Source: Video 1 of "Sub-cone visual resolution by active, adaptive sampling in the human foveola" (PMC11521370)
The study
The authors use adaptive optics scanning laser ophthalmoscopy to image foveal cones in living, healthy human participants. At the same time they display a tiny dark Snellen E in the infrared imaging raster, measure acuity and record eye motion.

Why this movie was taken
It is an example run of 20 successive trials in the eye with the highest sampling cone density. In each trial the E, in one of four orientations, is shown for 500 ms and the participant reports its orientation; an adaptive procedure (QUEST) sets its size. Gaze is unrestricted. Left: retinal video, recorded at 30 Hz (imaging light probably 788 nm). Right: Voronoi map of the same cones, each cell coloured by its modelled activation by the stimulus (colour scale not given). Red circle with white fill: cone density centroid, the anatomical centre; both panels appear to be aligned to it. Printed labels: trial number, E gap size in arcsec. Scale bar 5 arcmin. No clock is printed.

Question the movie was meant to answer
Where on the cone mosaic does the stimulus fall during each trial, and which cones does it engage?

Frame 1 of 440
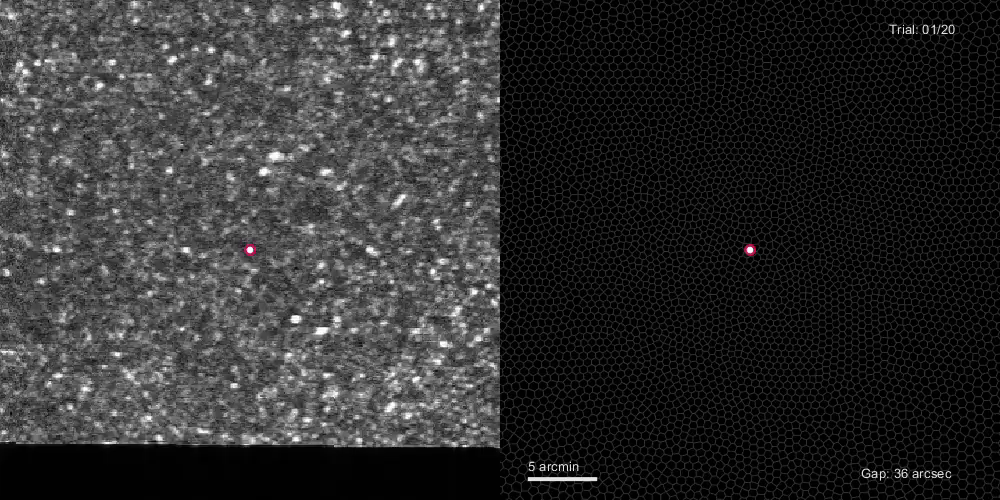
The system is the living human foveola, where slender, rod-free cones pack more tightly than anywhere else in the retina. Each cone guides light along its outer segment to visual pigment. Some light also returns through the pupil, which is why cones appear as bright points; their uneven brightness reflects differences in reflectance, not in signalling. The cell map shows the packing gradient, with the smallest territories around the density centroid and larger ones outward.

From other work, light closes cone channels and lowers glutamate release, and a dark target does the reverse. Midget pathways carry nearly one-cone signals to the brain, so cone spacing could limit acuity. The eye also never holds still, so drift sweeps an image across many cones. The experiment asks which cones a tiny E engages while the person judges its orientation.

Trial 1 is set at a 36 arcsec gap, making a standard five-unit E about 3 arcmin wide, probably six or so central cones across. No E is recognizable yet and no cone in the model is activated, so the mosaic appears to be at its pre-stimulus baseline, adapted to the steady raster. The raster stops short of the mapped region's lower edge, probably because gaze places the centroid off the raster's centre.

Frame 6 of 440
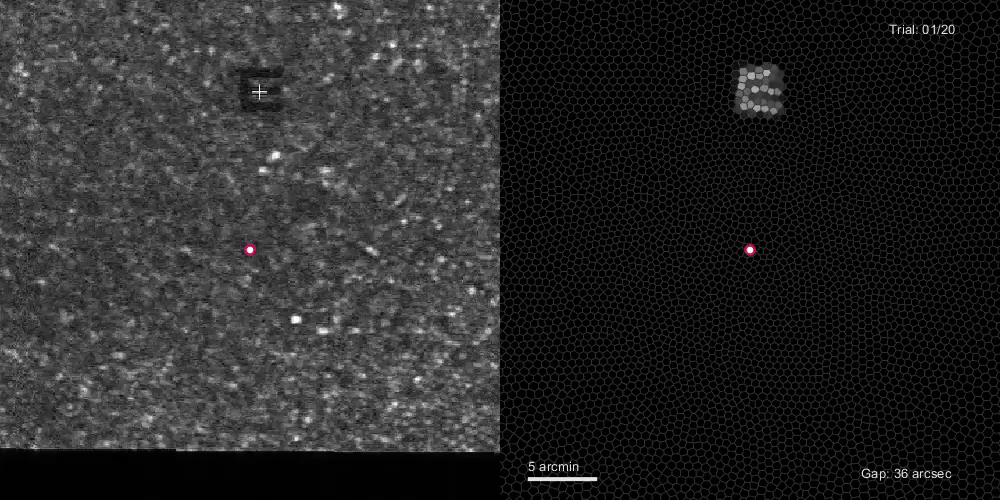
The E has come on, and its first image falls on cones about 12 arcmin from the density centroid, so the trial starts off the densest packing. In other eyes, letters land on average within about 7 arcmin of that centroid [PMC12922710], so gaze probably hasn't yet settled on the letter. Where the dark strokes lie, photon catch drops; those cones should depolarize and release more glutamate. The mosaic does not show this response directly: the map's graded patch is modelled, with strong cones tracing the strokes and weaker ones in the gaps, where optical blur probably spreads darkness. Bars roughly one cone wide give this letter a recognizable E pattern, open to one side.

Between the first two stimulus frames the letter slides by about 0.5 arcmin, roughly one cone spacing, in 33 ms, partly toward the centroid. That fits drift, and it is already handing the strokes to different cones. The field-wide dimming is probably optical, since it begins before the letter appears and isn't confined to the stimulated cones.

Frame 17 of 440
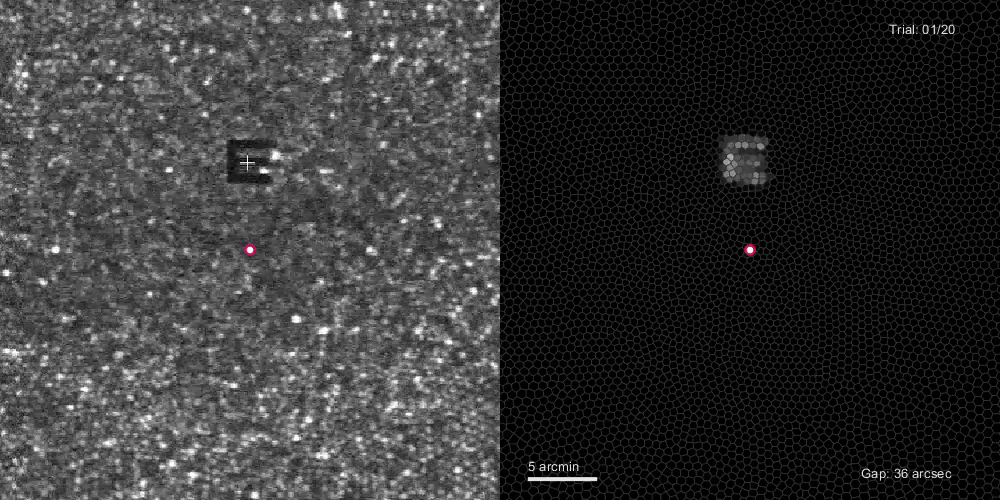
The eye drifts and carries the letter about 5 arcmin across the mosaic toward the density centroid, from roughly 11.6 to 6.5 arcmin away in about 0.37 s. The cone pattern stays put while the E and the raster's lower edge shift together, so the eye is moving under a raster-fixed letter. The slip is fastest early, at about 1 arcmin per frame, then slower, with a brief sideways excursion and return. No saccadic jump is evident. This supports the idea that gaze was still settling, though drift this short could head inward by chance.

Each shift recruits different cones. The modelled E blurs when strokes straddle cones midway, then partly regains its upright and outer bars. Modelled cones drop to baseline once the letter passes, whereas real cones integrate over tens of milliseconds. Downstream circuits probably combine these successive samples, in which gaps lost at one alignment can reappear at another. Cone reflections brighten across the whole field, supporting an optical cause for the earlier dimming.

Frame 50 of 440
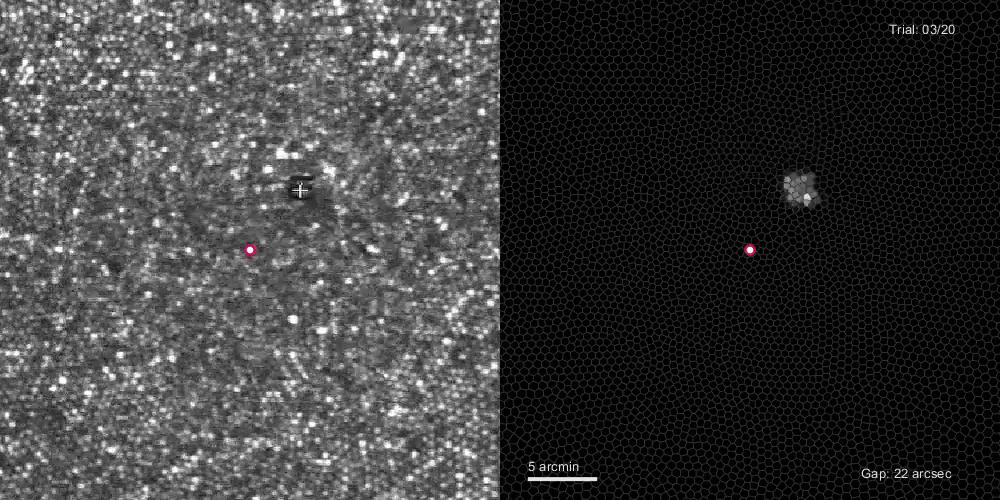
The eye repeats its inward drift in trial 2, carrying a new letter from about 11 to 7.5 arcmin from the density centroid over its 0.47 s on screen. Trial 1's letter had ended about 5.9 arcmin out, its strokes briefly the most strongly marked of that trial in the model. A second approach makes chance less likely, though a habitual drift direction would look the same. Trial 3's letter is about 6 arcmin out, on the same side, so gaze still isn't centring it on the densest cones.

Between letters, the modelled cones are at baseline. QUEST has cut the gap from 36 to 24 to 22 arcsec, probably after correct answers. Strokes are now finer than the local cones, about 30 arcsec apart, and the letter spans roughly four cones. Each cone therefore pools darkness from a stroke and light from a gap: one edge still stands out early in trial 2, but now the activation is a blotchy patch. A single static sample may be ambiguous, so the brain probably relies on successive samples as drift shifts strokes across cones. The movie doesn't show whether it does.

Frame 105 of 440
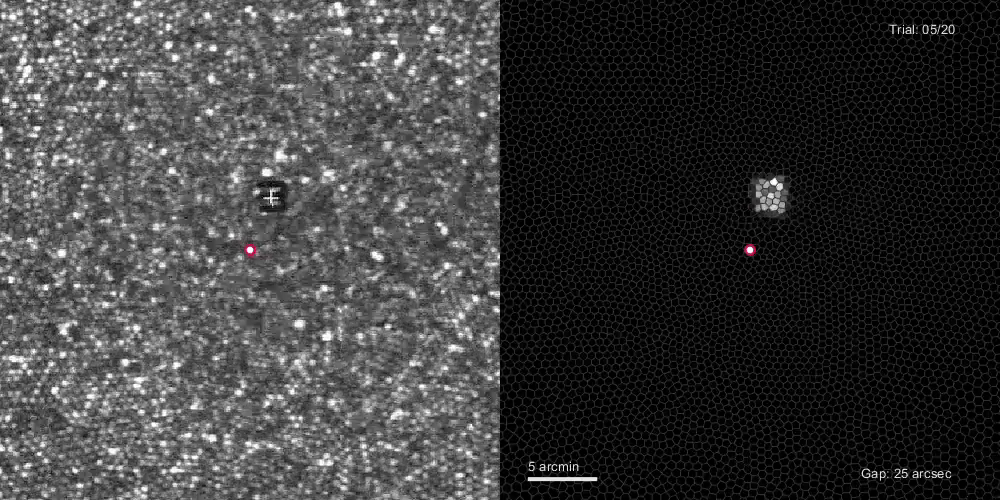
The eye drifts inward again in trials 3 and 5, but trial 4 breaks the pattern. In trial 3 the letter travels about 4.5 arcmin in 0.47 s, sideways and then toward the density centroid, ending about 3.4 arcmin from it and almost on its vertical midline. In trial 5 it slips about 3.6 arcmin, mostly sideways, from 6.1 to 4 arcmin out. Trial 4's letter instead edges outward from 7.5 to 8.6 arcmin before turning back to about 8. No step between frames exceeds about 1.1 arcmin, so drift, not a microsaccade, does the work. Inward settling still fits, but it isn't automatic, and no letter reaches the densest cones.

At 19 arcsec, trial 4's letter is only about three cones wide, and the model gives a compact cluster without clear gaps. QUEST then raises the gap to 25 arcsec, probably after a wrong answer, so sampling may be approaching this eye's limit. Modelled activation fades late in trial 4 as the letter turns, yet changes in trial 5 from weak and lopsided to a stronger, squarer patch as strokes cross new cones. Alignment with individual cones probably contributes, since gap size is constant within each trial.

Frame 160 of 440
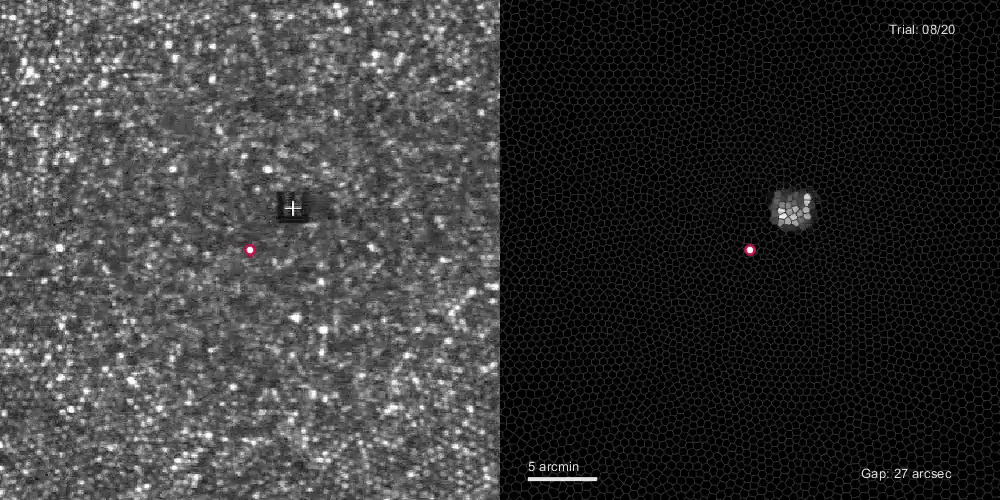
Fixation wanders around the foveolar centre between trials, while drift again carries the letter inward within them. Trial 6's letter slides about 5 arcmin in 0.47 s, from 7.2 to 3.9 arcmin from the density centroid, just crossing its vertical midline. Trial 7's lands about 7.9 arcmin out and well around the centroid to one side, comes in to 5.7 arcmin, then slips partway back to 6.7. Trial 8 is now about 4.4 arcmin out, between them. Drift or a microsaccade during the blanks could cause the jumps between trials. Such scatter weakens the idea of a fixed, offset locus.

QUEST raises the gap to 31 arcsec, probably after another error, then lowers it to 29 and 27, near one cone spacing. In trial 8 the modelled cones preserve part of the E, with a strong base and one limb.

Trial 7's modelled activation starts faint almost everywhere although the E is dark on the retina, then roughly doubles once the letter has slipped about 2 arcmin. By then most of the engaged cones are new, so alignment could explain the change, but a build-up over time in the model isn't excluded.

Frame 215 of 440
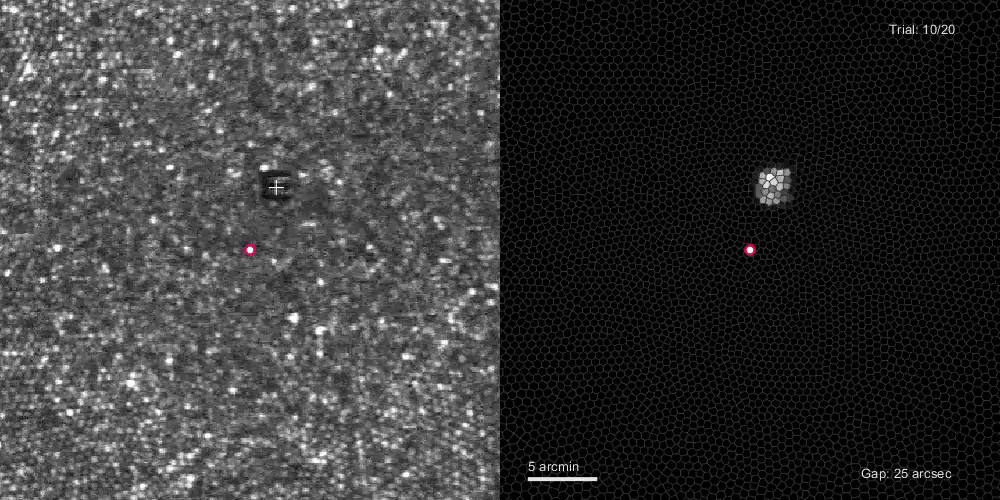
The eye brings the letter closer to the anatomical centre than in any earlier frame: trial 8's E slips about 5 arcmin over its 0.47 s, from 5.1 to about 2.1 arcmin from the density centroid, with its edge about 1 arcmin away. Trial 9's then drifts from 5.6 to 4.1 arcmin, and trial 10's has moved from 6.9 to 5.1. Trials 8 and 10 repeat the mostly sideways slip, and every letter so far has first appeared in roughly the same quarter of the mosaic, so I made too much of trial 7; an offset fixation locus with scatter and a habitual drift direction fits better.

QUEST eases the gap from 27 to 26 to 25 arcsec, probably after correct answers. In a hexagonal mosaic at this spacing, cone rows lie about 25 arcsec apart, so each stroke now gets about one row, near the sampling limit. The modelled cones form a nearly even patch although the E's limbs remain visible on the retina.

Modelled activation rises, dips and rises again within trial 8, and in trial 10 it halves and then recovers. Neither course looks like simple build-up over time; shifting alignment fits both.

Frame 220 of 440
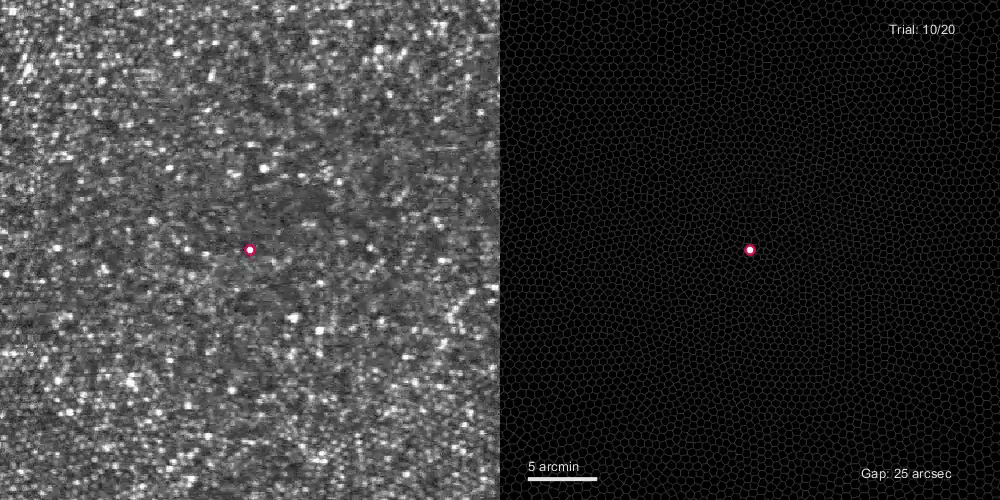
The eye finishes trial 10 with a short drift, then the letter goes off and steady raster light returns to the cones beneath it. Over the last 67 ms of the stimulus sampled here, the E slips about 1 arcmin, first obliquely inward and then almost purely sideways, ending about 4.2 arcmin from the density centroid. At roughly 15 arcmin per second and about two cone spacings, this fits ordinary drift and repeats the habitual direction.

Overall modelled activation hardly changes, but the strongest cones shift from the upper part of the patch to a short column on the left, perhaps sampling the E's spine. One more alignment may thus add a cue to orientation.

At offset the model clears within one frame, whereas real cones, and the circuits after them, would carry the signal for tens of milliseconds longer. The cones at the letter's site reflect again immediately, showing that the letter was missing light rather than altered cones.

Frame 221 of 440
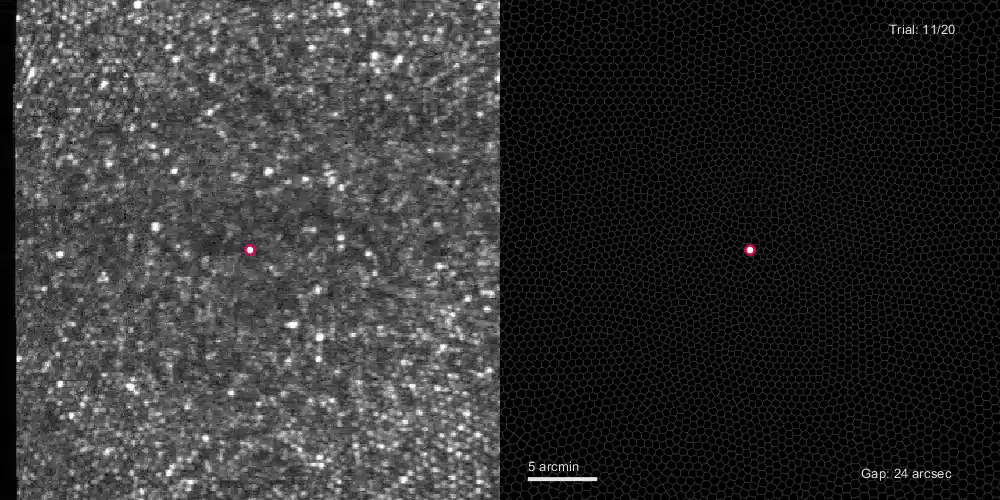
The eye has re-fixated in the untimed pause before trial 11, so the raster now covers a different part of the mosaic. Its side edge lies about 17 arcmin from the density centroid, at least 1 arcmin farther in than at the end of trial 10. Because the letter is fixed in the raster, the next E should fall on cones farther from that edge. Drift or a microsaccade could have caused the shift.

No E is visible and the modelled cones remain at baseline. QUEST has lowered the gap to 24 arcsec, probably after a correct answer, so each stroke will be about as wide as one row of cones.

Matching cones sit about 0.3 arcmin, more than half a cone spacing, from their previous position relative to the centroid, an alignment error rather than cone movement. If other frames carry similar errors, my reading of trial 10's activated column as the E's spine was too precise.

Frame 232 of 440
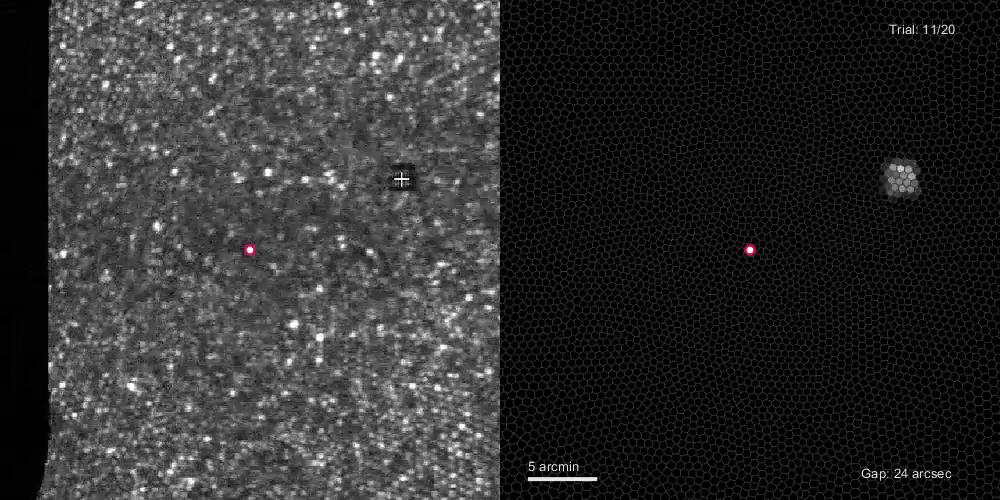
The eye now drifts the opposite way, carrying the letter away from the densest cones instead of toward them, and at the end probably launches a microsaccade. By onset the raster has already slipped about 0.8 arcmin outward across the mosaic. The E appears about 10.6 arcmin from the density centroid and slides another 1.5 arcmin in 0.27 s, first sideways and then increasingly upward, reaching about 12 arcmin, as far out as trial 1's onset. Its uneven steps never exceed about 0.7 arcmin, so ordinary drift fits. But in the latest scan the raster's side edge, nearly straight until then, bends by about 0.9 arcmin over the last lines, a few milliseconds of scanning. That is too fast for drift and would carry the letter back toward the centroid.

The outward slip weakens my idea of a habitual inward drift, although the letter still first appeared in its usual quarter. Cones here are about 33 arcsec apart, with rows probably near 29 arcsec, so the 24 arcsec strokes are finer than one row. The modelled cones form a four-cone-wide patch without readable limbs. That patch strengthens late, so changing cone alignment and the model's processing both remain possible. Whether the participant resolved this E isn't shown.

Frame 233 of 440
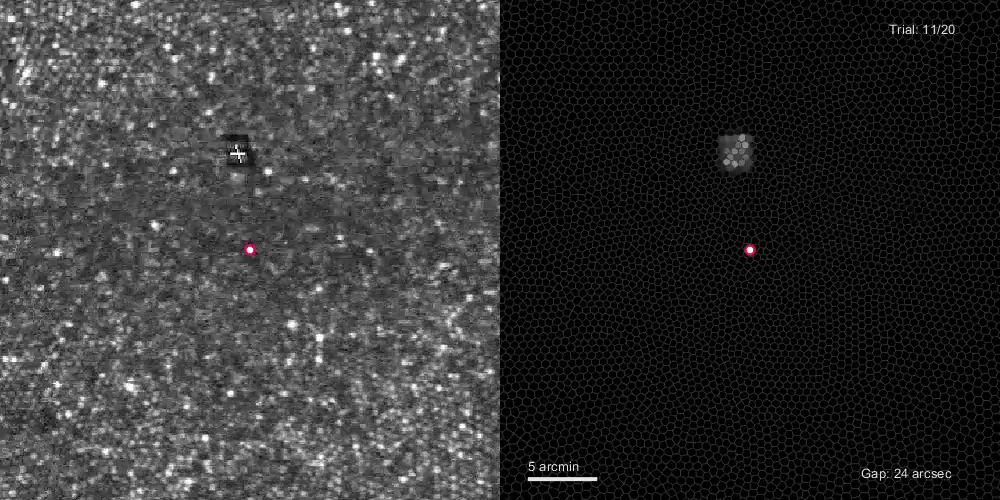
The eye completes its first clear microsaccade during a letter, moving the E about 12 arcmin across the mosaic, mostly sideways, in one 33 ms step. That is at least 6 degrees per second on average, far too fast for drift. The E skips past roughly 24 cones and lands about 7 arcmin from the density centroid, down from 12. In other work, microsaccades often correct fixation error left by drift, and this one probably does too, although it carries the letter just across the centroid's midline.

The letter is sheared where it lands, so the eye was probably still moving as the raster drew it. Modelled activation is weaker here, with only a short, bent string of stronger cones. A new alignment on different cones could explain that, as could motion-distorted strokes; a history effect in the model is possible but not needed. Whether vision was briefly suppressed isn't shown.

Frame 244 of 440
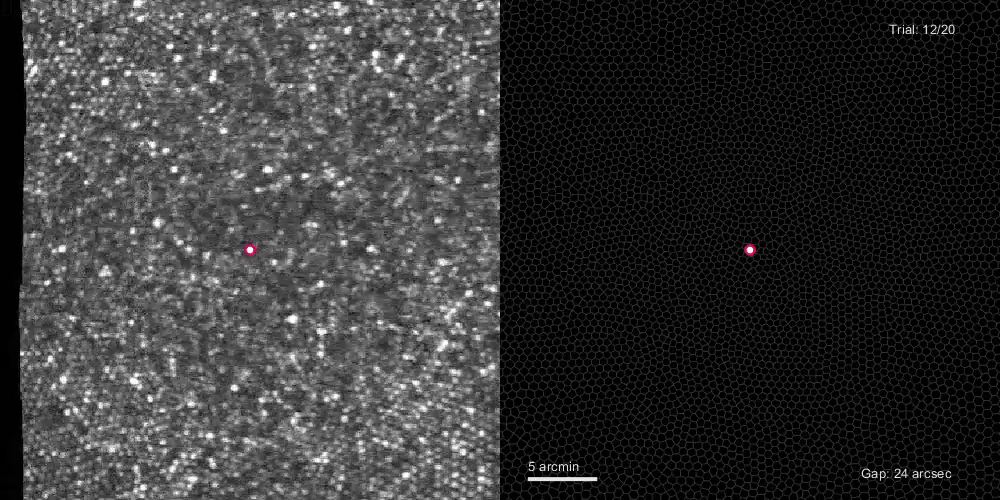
The eye partly reverses its microsaccade, then settles into slow slip before trial 11's letter goes off. In 67 ms the E travels about 3.9 arcmin back across the centroid's midline, most of it in the first 33 ms. It then slips only about 0.7 arcmin over the next 67 ms, ending about 8.4 arcmin from the density centroid. This fits a saccadic overshoot and return, perhaps with some lens wobble. The sampled position after the jump was therefore no stable landing: the net correction was from 12 to 8.4 arcmin, and the letter finished back on its usual side.

Modelled activation stays weak just after the return, even for a frame in which the letter hardly moves, then nearly doubles as it shifts another half arcminute. Steadiness alone doesn't strengthen it, so a change of about one cone spacing in alignment is the simpler account.

With the letter gone, the model is at baseline. Trial 12 opens with gaze shifted again, the raster edge about 16.5 arcmin from the centroid. The gap still reads 24 arcsec, so the answer can't be inferred.

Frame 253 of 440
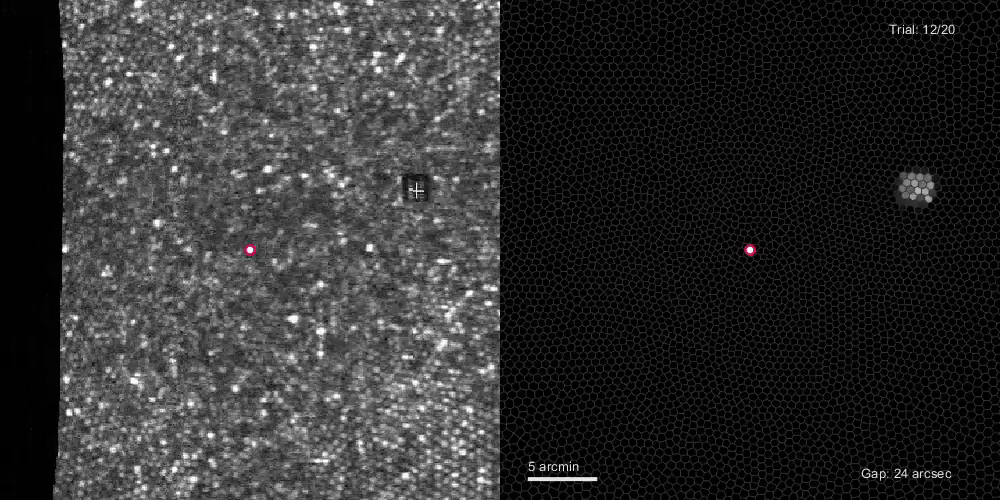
The eye again drifts outward, carrying trial 12's letter farther from the densest cones than any earlier position. The raster slips about 0.7 arcmin before the letter is seen, then the E moves, mostly sideways, from 10.7 to 12.8 arcmin from the density centroid in 0.2 s. A quick slip is followed by a near-pause and renewed movement, with no saccade-sized jump, so uneven drift fits. Two outward trials in a row suggest that drift direction varies and that error this size isn't corrected at once.

The E slides nearly its own 2 arcmin width, so it ends on an almost entirely new set of cones. Modelled activation still climbs from weak to strong and is highest after movement resumes, not in the pause. That fits a change in alignment, or a build-up in the model that follows the letter, better than dwell on the same cones. The roughly four-cone-wide patch has no readable limbs, as expected where 24 arcsec strokes are finer than the local cones.

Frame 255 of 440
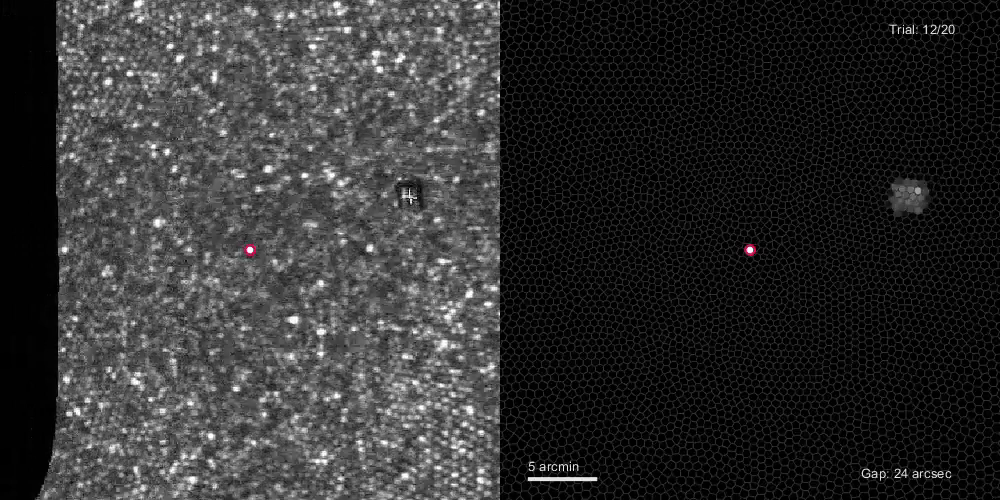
The eye reverses its outward drift and, late in this interval, probably launches a microsaccade. The letter first shifts about 0.6 arcmin back toward the density centroid in 33 ms, then only about 0.3 arcmin, mostly vertically, ending about 12.3 arcmin out. The raster scans the retina line by line, so its side edge records eye motion within a frame: nearly straight at first, it bends by roughly 1.2 arcmin over the last lines, a few milliseconds of scanning. That implies several degrees per second, too fast for drift. If the motion continues, it will carry the letter toward the densest cones, as a correction for accumulated error would. The E was drawn before the bend, so it hasn't yet jumped.

Modelled activation fades over both steps although the letter stays on and mostly overlaps the same cones; one cone near its edge remains strongest. This weakens my build-up idea from the last note and leaves changing alignment, or the model's response to motion, as possibilities.

